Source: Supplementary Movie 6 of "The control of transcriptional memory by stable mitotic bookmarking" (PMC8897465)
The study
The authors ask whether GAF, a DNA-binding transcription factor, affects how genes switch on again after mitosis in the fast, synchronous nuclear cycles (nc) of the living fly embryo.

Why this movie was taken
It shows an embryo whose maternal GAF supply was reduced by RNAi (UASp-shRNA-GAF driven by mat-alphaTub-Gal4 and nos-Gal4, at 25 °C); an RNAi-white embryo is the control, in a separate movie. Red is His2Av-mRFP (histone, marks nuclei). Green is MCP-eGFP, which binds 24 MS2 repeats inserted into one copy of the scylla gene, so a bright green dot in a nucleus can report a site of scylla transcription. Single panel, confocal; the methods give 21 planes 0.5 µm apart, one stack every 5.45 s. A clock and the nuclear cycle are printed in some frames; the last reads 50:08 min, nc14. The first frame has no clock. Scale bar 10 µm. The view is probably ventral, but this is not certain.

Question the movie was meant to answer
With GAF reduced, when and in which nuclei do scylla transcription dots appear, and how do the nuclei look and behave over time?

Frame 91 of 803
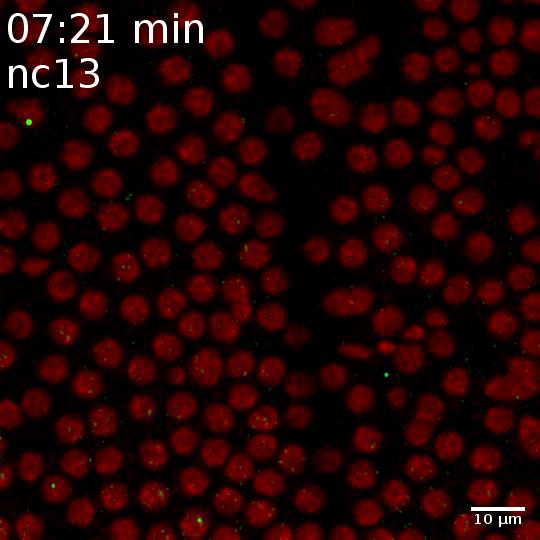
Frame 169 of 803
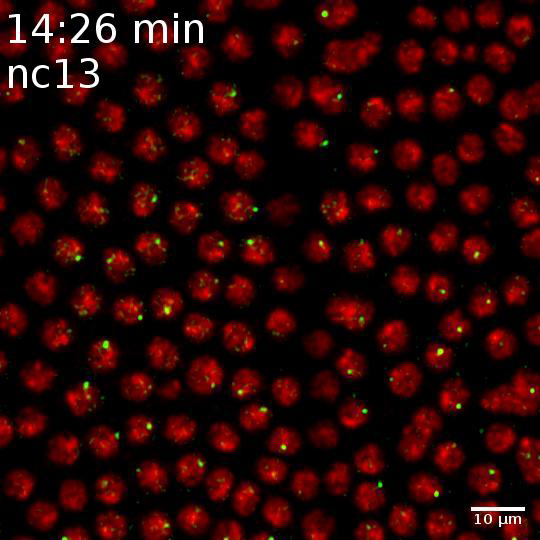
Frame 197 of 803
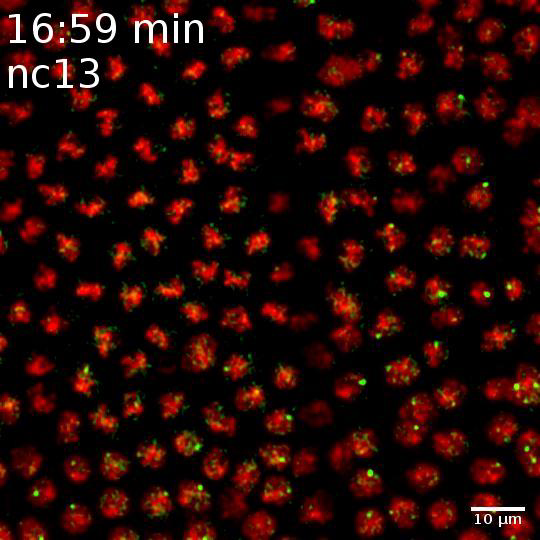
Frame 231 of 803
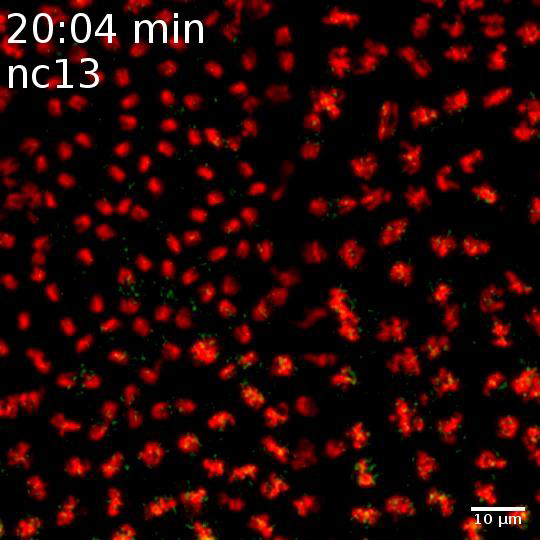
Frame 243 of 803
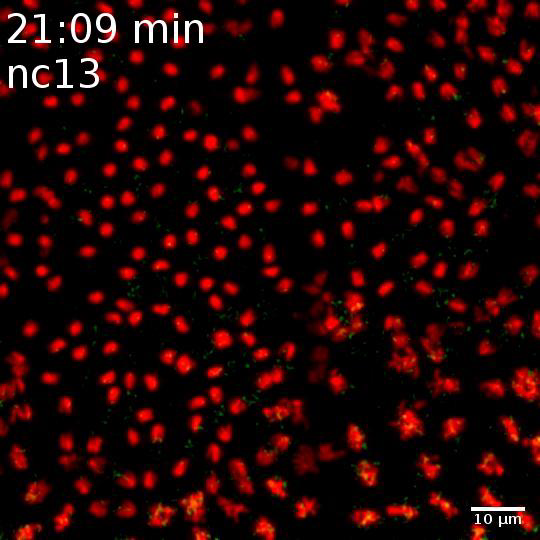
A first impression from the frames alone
Late scylla onset may partly reflect a slow embryo-wide clock, not only a gene-specific delay. Seen: the nc13 clock runs to at least 21:42, lasting scylla spots reach ten only at about 11 min, and anaphase takes over two minutes to cross a field about 100 µm wide. In nc14 the peak and shutdown also come late against the control described in the notes. Known: temperature, imaging stress and DNA damage can all lengthen syncytial cycles. Inference: if nc13 is stretched, part of the delay credited to low GAF would disappear once time is scaled to cycle length. The similar time of the first nc14 spots argues against one simple scaling factor, so the two effects could be separated.

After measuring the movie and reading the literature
Slow nuclear cycle explains part of gene delay
In one fly embryo short of GAGA factor, the thirteenth nuclear cycle ran about a fifth longer and less evenly than in one control embryo, and rescaling time by that stretch removes about a fifth of the delay of the earliest scylla spots and about half of the median delay in that cycle.

All of this rests on one RNAi-GAF embryo and one RNAi-white embryo. More GAF embryos, temperature-slowed controls and checkpoint markers, which the causal claim needs, do not exist in the data.

The reader was right that this embryo is slow. Its nc13 lasts 21.9 min against about 18.2 by the clock, and 21.9 against 18.4 in local windows, with 16 of 16 GAF windows longer than every control window. The added time is mainly interphase, 15.1 against 12.5 min; mitosis differs little and overlaps. Prophase spreads over 2.9 min across the field against 0.7, and anaphase over about 3.2 against 1.2 min by eye.

A uniformly slow clock is not the best fit. Nuclei swell after the nc12 division about as fast as in the control, although nc14 swelling is slower. The movie opens on a damaged nc12 division. A checkpoint could lengthen interphase, but this is inference.

Does the stretch explain late scylla? In part. In nc13 the tenth lasting spot comes at 8.5-9.1 min local time against 4.2-4.7, and the median at 11.6-12.1 against 8.2-8.7. As a fraction of interphase both remain late, at three of four thresholds; at the loosest, noise-limited one the medians agree. Scaling by 1.20 removes about a fifth of the early delay and 42-60% of the median delay. In nc14 the earliest spots are nearly on time (3.3-3.6 against 2.5-3.1 min), while the median is late by a factor of 1.6-1.8. The reader's refuting test, delay remaining after scaling, is met for the strong idea, not for 'part of the delay'.

Two results cut across this. The three non-GAF embryos span up to 6.4 min in nc13, more than the GAF-white gap, so the stretch cannot be assigned to GAF. And across the four movies my nc14 medians do not follow nc13 length (10.2, 10.3, 6.9, 11.3 min), whereas the paper's pooled t50 values (7.5, 9, about 9, about 12) do follow or tie. The measures differ, so this comparison decides nothing.

The authors kept RNAi-GAF movies for visible defects. The parts read report mitotic defects and an absolute delay, but no cycle length or rescaled onset; the text says about 6 min while Fig. 5a reads about 3. Supplementary Figs 7-8 could not be seen. Asynchronous mitosis after GAF loss is published (PMC8079149).

Verdict: real observation, partial confound in this pair, cause open.

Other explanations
1. One embryo-wide clock sets all of the delay. For: nc13 is stretched; early nc14 onset differs only by about the stretch; nc14 nuclear growth is slower; and the paper's pooled t50 values (7.5 dorsal, 9 ventral, about 9 white, about 12 GAF) rise or tie in the order of nc13 length in the four movies (12.0, 15.0, 18.4, 21.9). Against: nc13 onset is late as a fraction of interphase at thresholds 50, 70 and 90; nc14 median ratio is 1.6-1.8, not 1.19; my own nc14 medians in the same four movies are not ordered by nc13 length (10.2, 10.3, 6.9, 11.3 at threshold 50). My medians are spot-track onsets from decondensation, not per-nucleus first activation, and disagree with the paper's t50 order, so this test is inconclusive. 0.12.

2. Lower stage temperature. For: no temperature record per movie; RNAi-white is slower than both wild types although methods give 21 C except RNAi (25 C from the brief). Against: early nc13 swelling and mitosis near control. 0.15 as main cause of the stretch.

3. Ordinary embryo variation. For: the three non-GAF embryos span 6.4 min (5.3 if 5.45 s/frame), more than the 3.5 min gap; wave speeds vary widely between embryos. Cannot be excluded with n=1. 0.3 as main cause.

4. Selection. Authors kept RNAi-GAF movies with dropout, bridges or failed gastrulation. Likely contributes, 0.6.

5. Detection artefact. For: the control display is noisier, and at threshold 35 the median fractions are equal (0.87 v 0.88), with control tenth onset at an implausible 1.6 min. Against: from 50 to 90 onsets barely move, and loosest GAF (8.5) is later than strictest white (4.7). 0.1.

6. One printed zero over a slow wave misstates local time by 1-2 min. Real, but local alignment leaves the delay. 0.05.

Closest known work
Nearest, opened: PMC8079149. Maternal GAF removal gives asynchronous mitosis, bridges, disordered nuclei and dropout, with a suggested DNA damage response and a role in nuclear division (citing Bhat et al. 1996, not opened). Same: uneven mitosis and defects after GAF loss. Left as new: a number for nc13 length in one embryo and scylla onset set against local cycle phase.

PMC3566930 (opened): reduced maternal MOF gives bridges, asynchrony and damage checkpoint activation; states that checkpoint pathways delay mitotic entry. Same kind of consequence, different gene.

PMC3813724 (opened): mitotic waves slow each cycle and vary widely between embryos. Same wave behaviour, no GAF.

PMC6281682, PMC3616919, PMC9667882: search results only, not opened.

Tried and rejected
Count-doubling per tile as anaphase marker: scattered and edge-hitting in both movies, dropped. Half-maximum area crossing gave interphase 15.3 v 12.2 min, in agreement. Threshold 35: fractions equal (0.87 v 0.88), dropped because control noise sets the early onsets. nc14 half-rise/nc13 length: 0.46 GAF, 0.18 white, 0.45 and 0.39 wild type at threshold 50: no common factor, and RNAi-white is the odd one, so the GAF-white contrast leans on one unusual control. Slower nc14 growth in GAF: measured, but crowding, focus and field movement (frame differences jump at 257-275) confound it; reported, cause not claimed. nc13 nuclear area is smaller in GAF (about 600 v 884 px) with more objects (191 v 147 per field), but depends on display, threshold and fragments.

